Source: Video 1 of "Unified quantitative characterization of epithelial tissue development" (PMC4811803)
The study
The authors film epithelia in Drosophila pupae, segment and track the cells, and use links between neighbouring cell centres to measure tissue deformation and the part due to each cell process.

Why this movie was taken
It shows the workflow on a detail of the scutellum (part of the dorsal thorax); no mutation is mentioned. Confocal, one image per 5 min, 11h25 to 27h25 after pupa formation (APF, printed); no scale bar. Top row: (a) E-Cad:GFP, cell contours; (b) tracking: light, medium, dark green = 1, 2, 3 or more divisions, black = last five frames before delamination, red = fused; (c) links: thin blue = conserved, thick = appearing or disappearing by division (green), rearrangement (magenta), delamination (black), integration (purple), fusion (red), boundary flux (orange); thick black outlines = tracked patches. Rates per patch: (d) tissue, (e) divisions, (f) rearrangements, (g) size and shape changes, (h) delaminations. Circle = dilation (white positive, grey negative); bar = direction and amount of elongation. Rates use a 2 h sliding average, so d-h stay still at the start and end.

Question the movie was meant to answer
How does each patch deform over time, and how much does each cell process contribute?

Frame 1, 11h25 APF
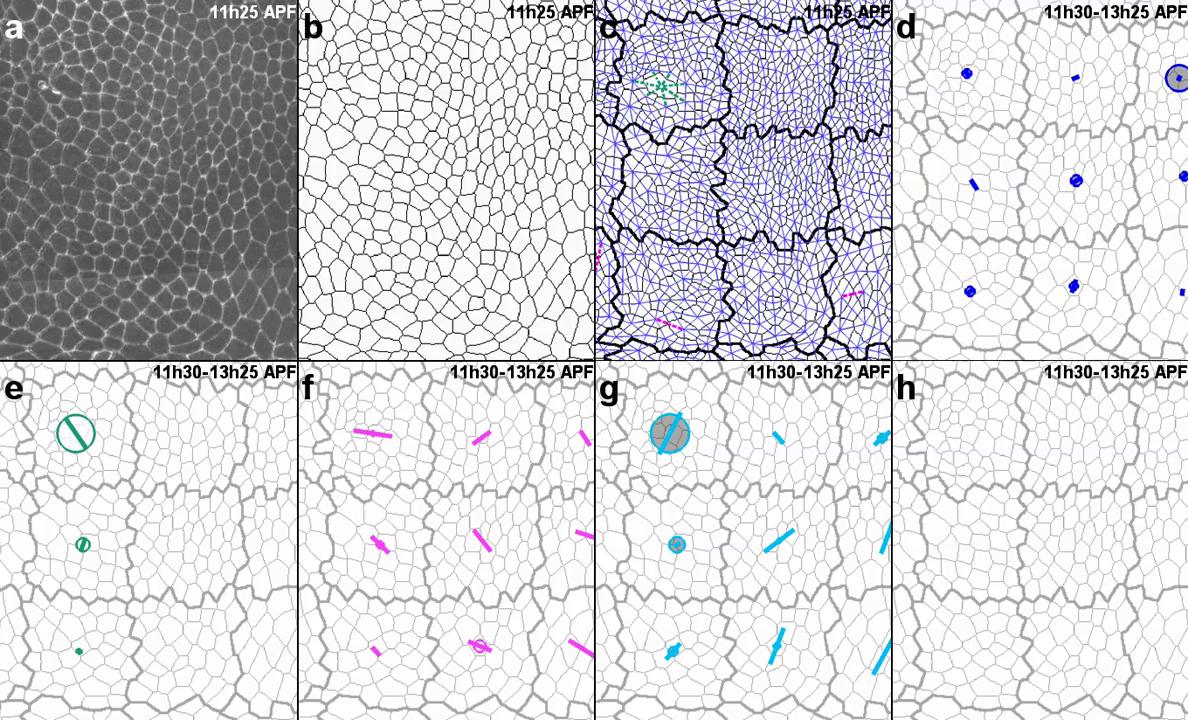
The scutellum is a single-layered epithelium whose cells hold together through E-cadherin belts coupled to contractile actomyosin; E-Cad:GFP traces these belts. Because neighbours stay attached, the sheet can change form only if its cells divide, exchange neighbours, change size or shape, or leave by delamination. The experiment asks how much each of these contributes to the deformation of each tracked patch.

At 11h25 APF the tissue is fairly quiet. Its cells form a closed polygonal mosaic, no cell yet carries a division colour, and almost all neighbour links are conserved. One cell is dividing, surrounded by changing division links, and only a few contacts are rearranging. No delamination is registered.

The first averages, covering 11h30-13h25, already show cell processes offsetting each other. In the patch containing that mitosis, divisions add a large positive dilation, but cell size change is about as strongly negative, so the tissue barely dilates. That fits a cell splitting into smaller daughters with little net growth. The elongation axes of division and cell shape also lie about 65° apart, so they partly cancel. Elsewhere, rearrangements and shape changes often oppose each other too. In other work, most notum cells divide during the following hours, so proliferation will probably spread.

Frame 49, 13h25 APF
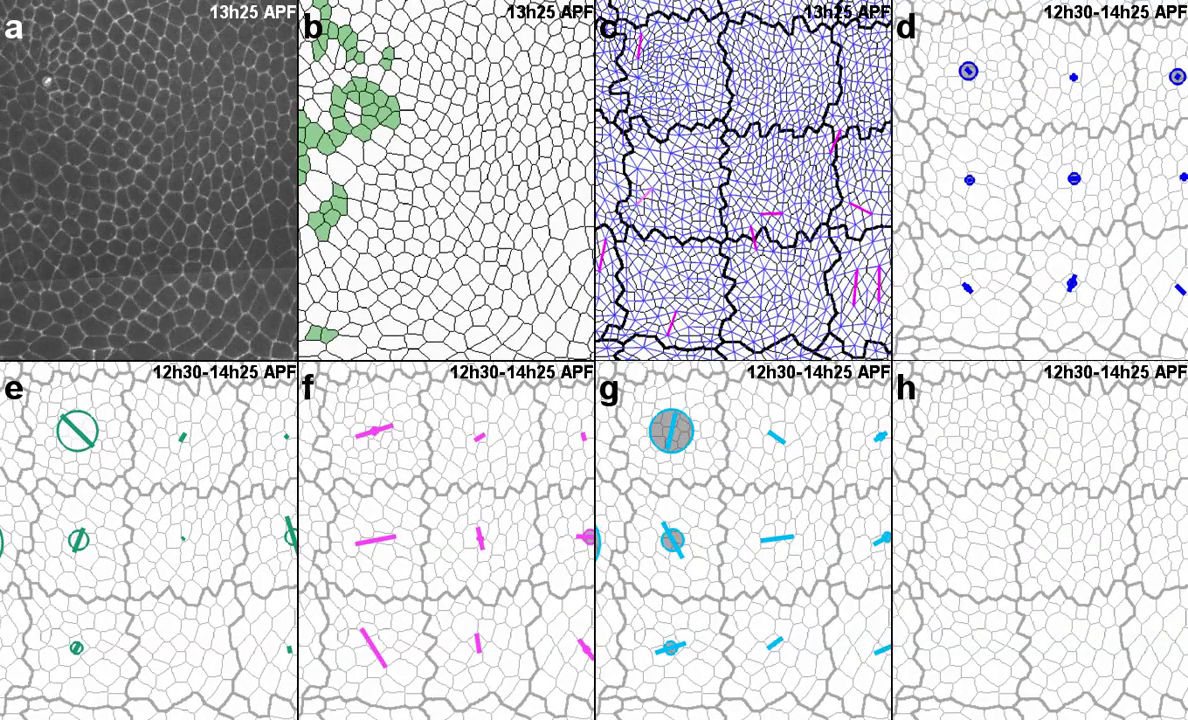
The scutellum has begun its first visible round of division, and cells enter it in a local pattern, not all at once. One daughter pair at 11h30, joined by a second nearby at 11h35, has become several clusters by 13h25, concentrated on the side of the first mitosis, with an isolated pair farther off. Every marked cell has divided once, and most of the tissue has not divided yet. Notum cells wait in G2 before these mitoses, and the balance between String/Cdc25 and Wee1/Myt1 sets when they leave it (PMC4958321), so the clustering probably reflects local differences in their release. The movie does not test this.

Sister cells stay side by side within a closed mosaic, so adhesion survives cytokinesis. In the most proliferative patch, shrinking cell size still almost cancels the positive division term, leaving little net dilation: mitosis mainly partitions existing area. Rearrangement now contributes more elongation in the two patches below it, but cell shape change there runs at a wide angle to it, and the tissue deforms little. No delamination contribution appears.

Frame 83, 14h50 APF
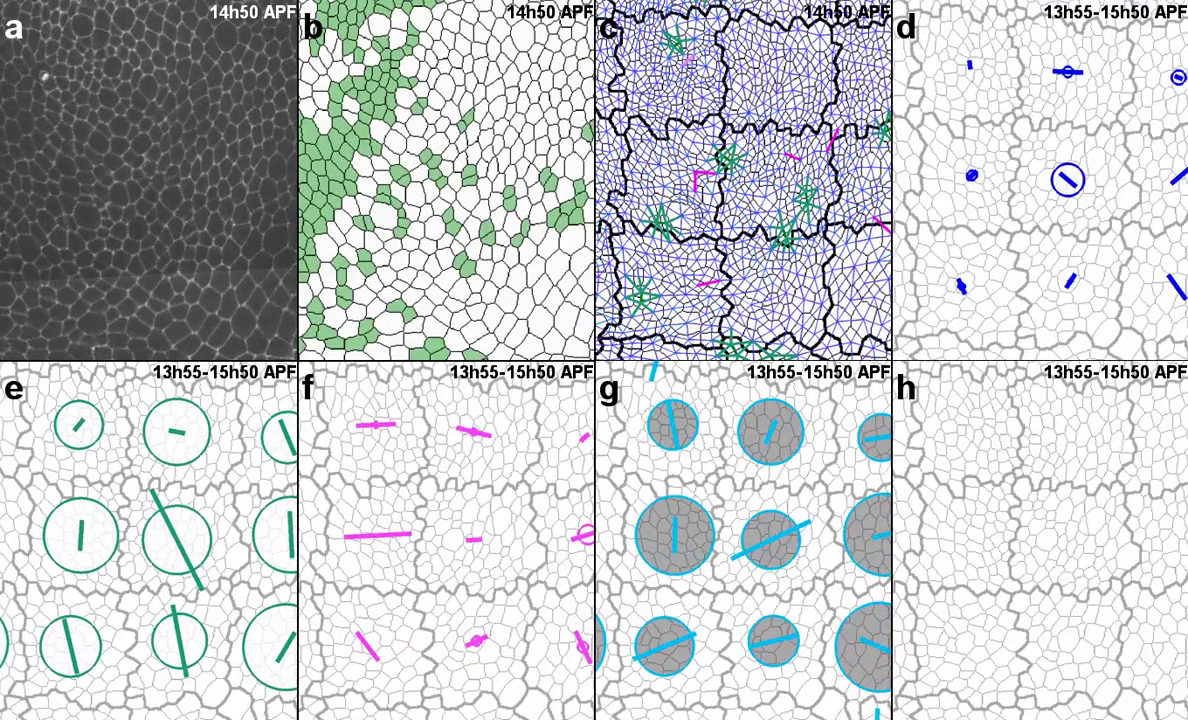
The scutellum has moved from patchy division into a widespread first round, as the original clusters expand and, mostly after about 14h20, many isolated daughter pairs appear among undivided cells. Every marked cell still has only one division behind it. This scatter suggests that G2 release is not simply a continuous wave from the first cluster; cells may differ individually in their readiness for mitosis, though the movie does not show the trigger.

Division now adds strong positive dilation in all the main patches, matched by shrinking cell size, so tissue area changes little; only the central patch dilates noticeably. There, divisions share a clear axis and shape change runs nearly crosswise, probably because splitting an elongated mother leaves rounder daughters. In the neighbouring patch nearer the first clusters, division and shape change instead share an axis, and rearrangement opposes both.

Delamination still contributes nothing visible. These averages run to 15h50, so they include divisions still to come.

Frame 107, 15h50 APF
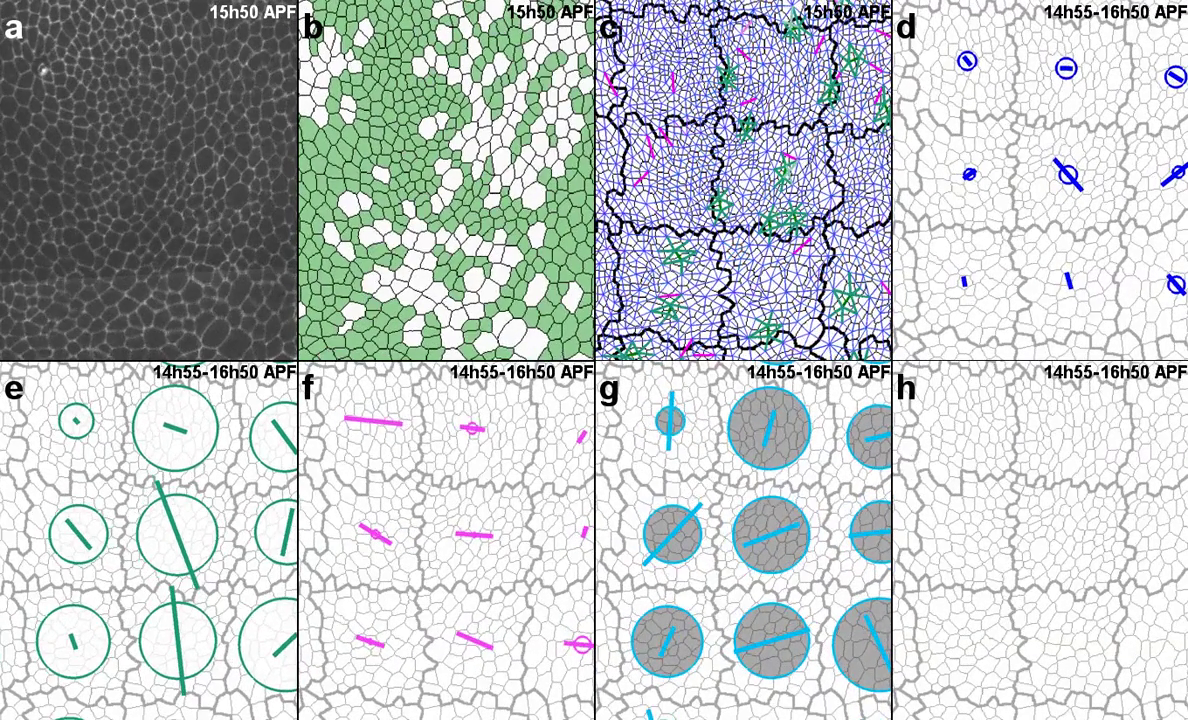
The scutellum has gone through the steepest part of its first division round so far: more than a third of its original cells divide in this hour, so scattered daughter pairs have merged and the majority of cells have now divided once. The undivided cells remain mainly as a band in the lower tissue, in a broad area opposite the first clusters, and in a pocket in the upper corner beside the first clusters themselves. Even near the starting point, then, some cells hold back. No cell shows a second division, so release into mitosis is staggered but compressed, as expected if most cells were already waiting in G2.

Division dilation is falling in the upper and middle patches nearest the first clusters, probably because fewer undivided cells are left there, while it has risen in the central column. Cell size loss follows it closely, so net area gain stays small.

In the central patch, dilation shrinks and elongation grows: oriented division stays strong, opposing shape change weakens and rearrangement increases. In its neighbour toward the first clusters, division and shape change, previously aligned, now run crosswise. Delamination still contributes nothing visible.

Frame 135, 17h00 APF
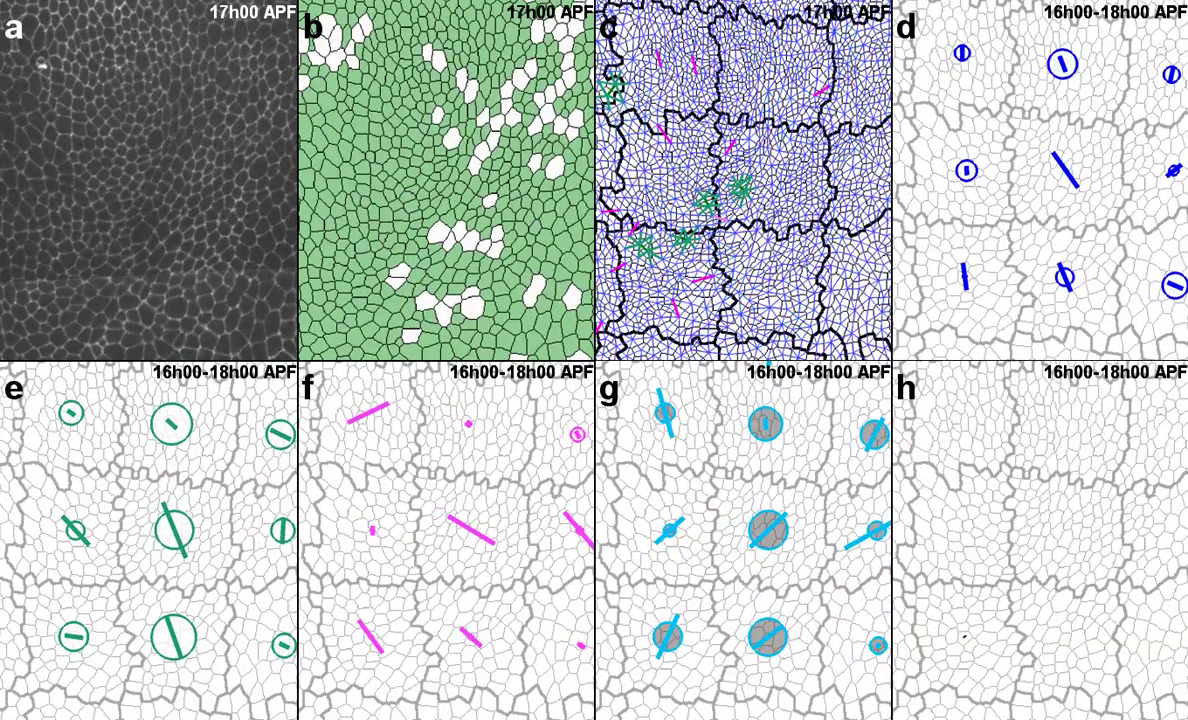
The scutellum is finishing its first division round because few undivided cells remain. Most cells have divided once and none twice; the holdouts persist in one upper corner, in a loose group opposite the first clusters, and as remnants of the lower band, with only a few mitoses under way.

Division dilation has therefore fallen in most patches, and cell size loss has shrunk with it, most sharply in the lower patch farthest from the first clusters. This parallel decline supports the view that mitosis mainly partitions existing area.

In the central patch, net dilation has almost vanished while elongation persists. Rearrangement has strengthened and turned closer to the division axis, so both now favour tissue elongation while shape change opposes it. Neighbour exchange may be relaxing stress or reflect active junction remodelling; these averages cannot tell.

A minute delamination contribution appears in the lower patch on the side of the first clusters. No cell is yet marked as delaminating, so the averaging window is probably anticipating a loss after 17h00.

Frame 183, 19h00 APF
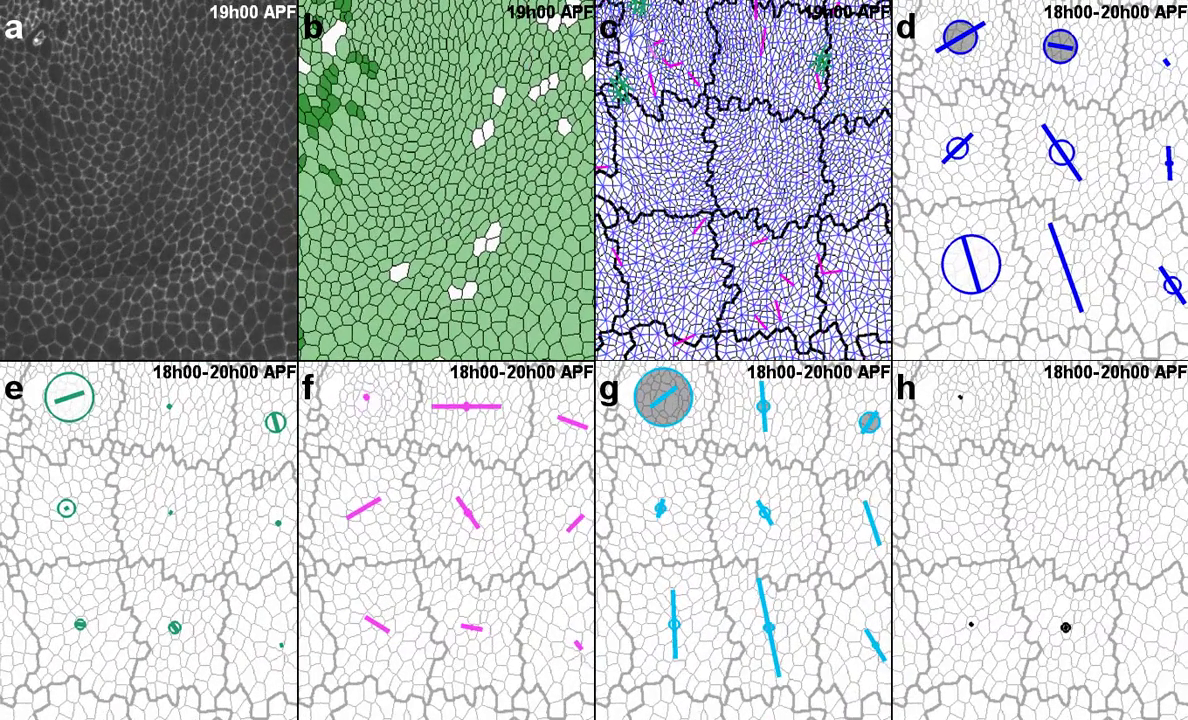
The scutellum is moving from its first division round to a local second one. Twice-divided cells appear from about 17h20 APF on the side of the first clusters and multiply in that upper corner, while scattered undivided cells persist elsewhere. Early first division may favour early re-entry, although regional cues could do the same. One undivided cell in the corner enlarges around a bright E-cadherin ring; it is probably part of a scutellar bristle organ, whose shaft and socket cells copy their DNA without dividing (PMC3368872).

Division still adds area near this corner, but cell size loss exceeds it, so that patch contracts, as does its upper neighbour, where division has nearly stopped. As division fades in the central patch, the opposing shape change disappears and turns to reinforce rearrangement. This supports the idea that oriented division had produced that opposition. In the lower patches, cell elongation now drives tissue elongation, and the one nearest the first clusters expands as its cells enlarge slightly. Pull from neighbouring tissue could stretch these cells, but forces are not measured.

The first marked delaminations occur in the lower tissue: two cells are lost one after the other in the patch nearest the first clusters, around 17h25 and 18h00, and a third leaves beside the undivided group by 18h45. Each removes little area.

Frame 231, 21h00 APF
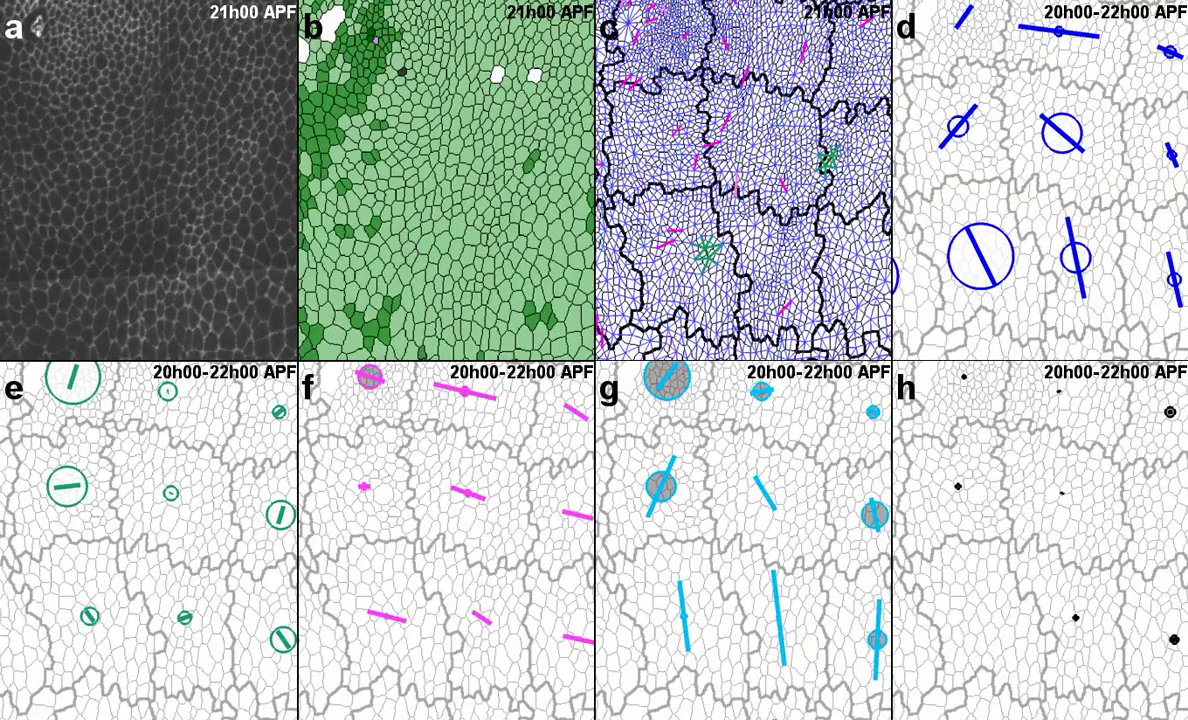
The scutellum now runs two division rounds at once. Twice-divided cells thicken into a band along the side of the first clusters, and from about 20h00 isolated second-round pairs also appear in the lower tissue and beyond the centre. So re-entry is not simply a front spreading from that corner; local differences in cell-cycle control probably contribute. One pair in the upper corner is counted as third-round at 20h05, but only about 10 min after its second division and beside a cell tracked as 'new', amid a cluster of rounded mitotic cells, so this is probably a tracking swap. Meanwhile the lower undivided group disappears: some cells enlarge by 20h40, probably rounding for mitosis, and the last divides at 21h00.

In the patch below the upper corner, cell size loss offsets most of the rising division, so the patch dilates only modestly, and shape change lies about 60° from the division axis, partly opposing it. The two contracting upper patches no longer lose appreciable area, while the centre dilates more. In the lower patches, cell elongation still drives tissue elongation, partly opposed by rearrangement.

Delaminations are now scattered across several patches, including one beside the undivided group at 20h00, but their contribution stays tiny.

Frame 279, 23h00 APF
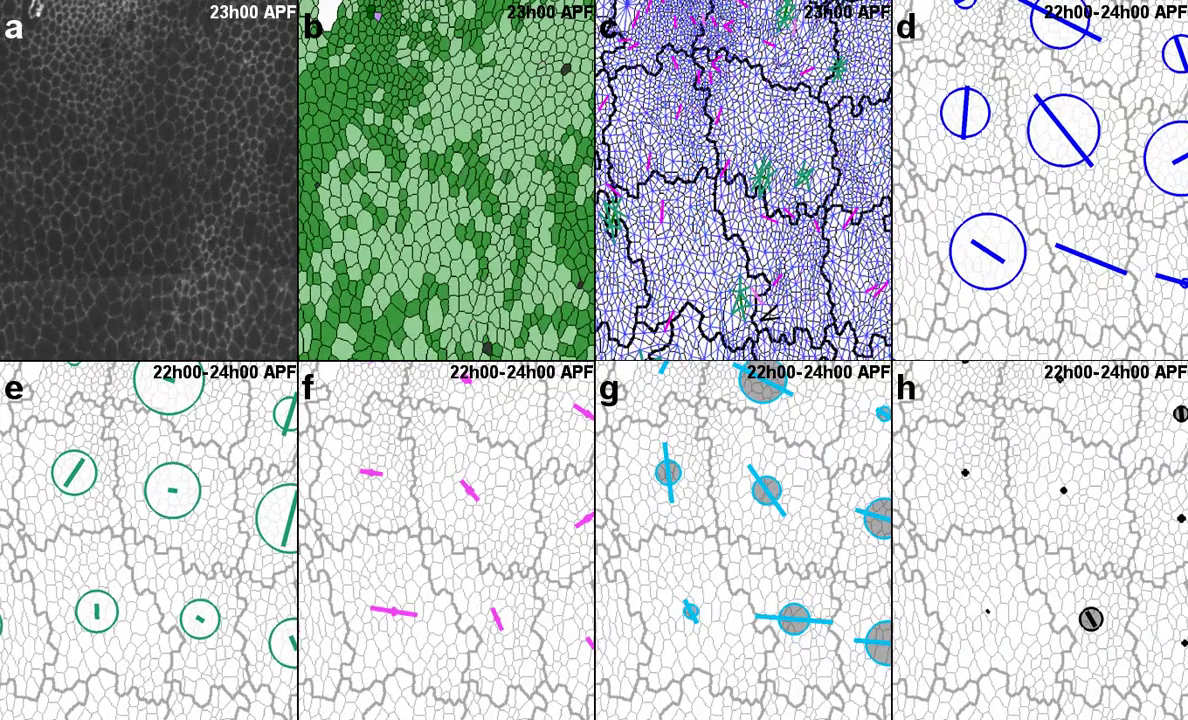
The second division round becomes widespread, slowly until about 21h40 APF and then faster, as isolated twice-divided pairs fill in across the lower tissue and on the side opposite the first clusters. The corner band also advances, leaving an upper central strip still mostly divided once. This supports scattered, locally controlled re-entry over a single front.

Division dilation rises sharply in the upper and middle central patches, but cell size loss only partly offsets it, so both expand. Unlike in the first round, division is no longer mainly partitioning fixed area; cells probably grow or are stretched between mitoses. Central divisions now share little common axis, and aligned shape change and rearrangement carry the elongation there.

In the lower central patch, shape change has turned almost a quarter turn, ending the earlier stretch. Tissue elongation follows it to within about 20°; rearrangement lies roughly 65° from shape change, so it weakens and rotates the tissue's elongation without reversing it. Cells are marked for delamination one after another in the lower tissue from about 22h10. In this patch, cell size loss cancels most of division's area gain and delamination removes the rest, so its area stays constant.

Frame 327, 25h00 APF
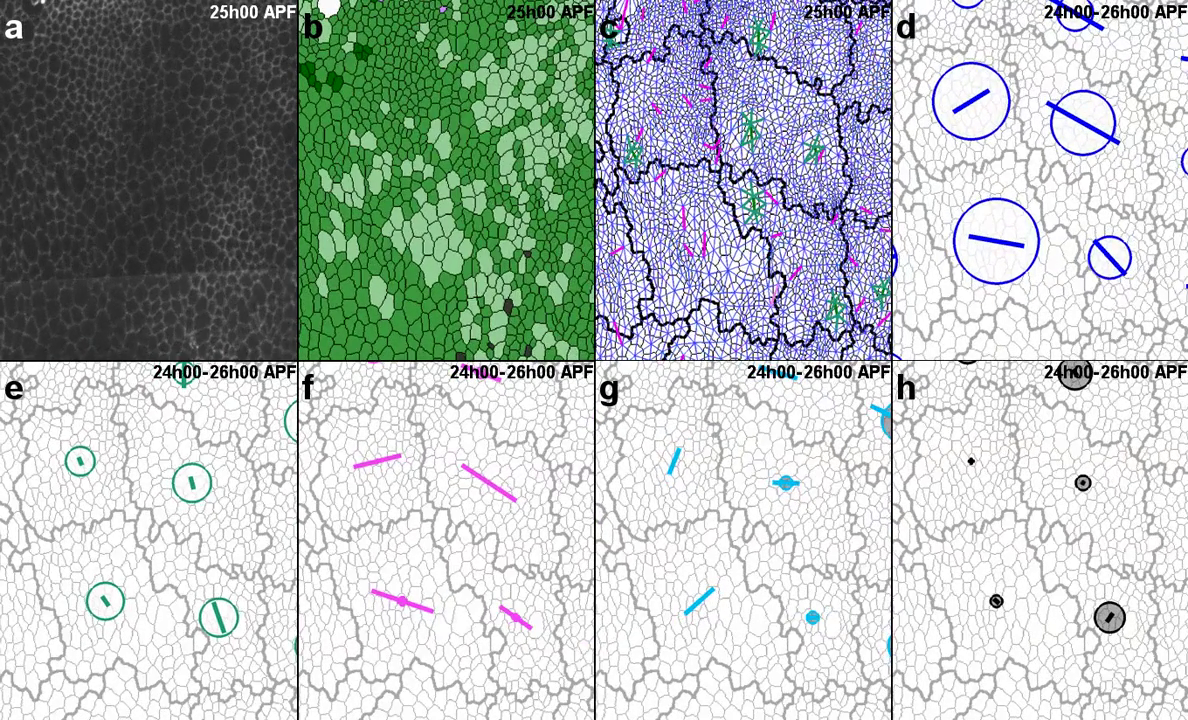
The scutellum has pushed its second division round through most of the tissue, and neighbour exchange is replacing cell shape change as the main source of elongation. Cells divided only once persist mainly in an upper area opposite the first clusters and in a lower-tissue group of large cells. A third division begins below the upper corner at about 23h45, with more pairs by 24h25, so the region that re-entered first also cycles furthest.

Rearrangement strengthens in all four main patches, and tissue elongation now lies close to it. Near the upper corner, tissue elongation has rotated from the shape-change axis to the rearrangement axis. Cells may be relaxing earlier stretch by exchanging neighbours, or actively remodelling junctions.

Cell size loss has nearly vanished while division continues, so these patches expand: daughters probably grow, spread or are pulled between mitoses. Cell loss becomes frequent, especially between 23h10 and 24h20, and its contribution is largest in the lower central patch. Even there division outweighs delamination and a slight further shrinkage of the cells, so the patch expands. The delamination and whole-tissue circles appear to be drawn about three times larger than those for division and cell size; on that reading, delamination removes only about a quarter of the area that division adds.

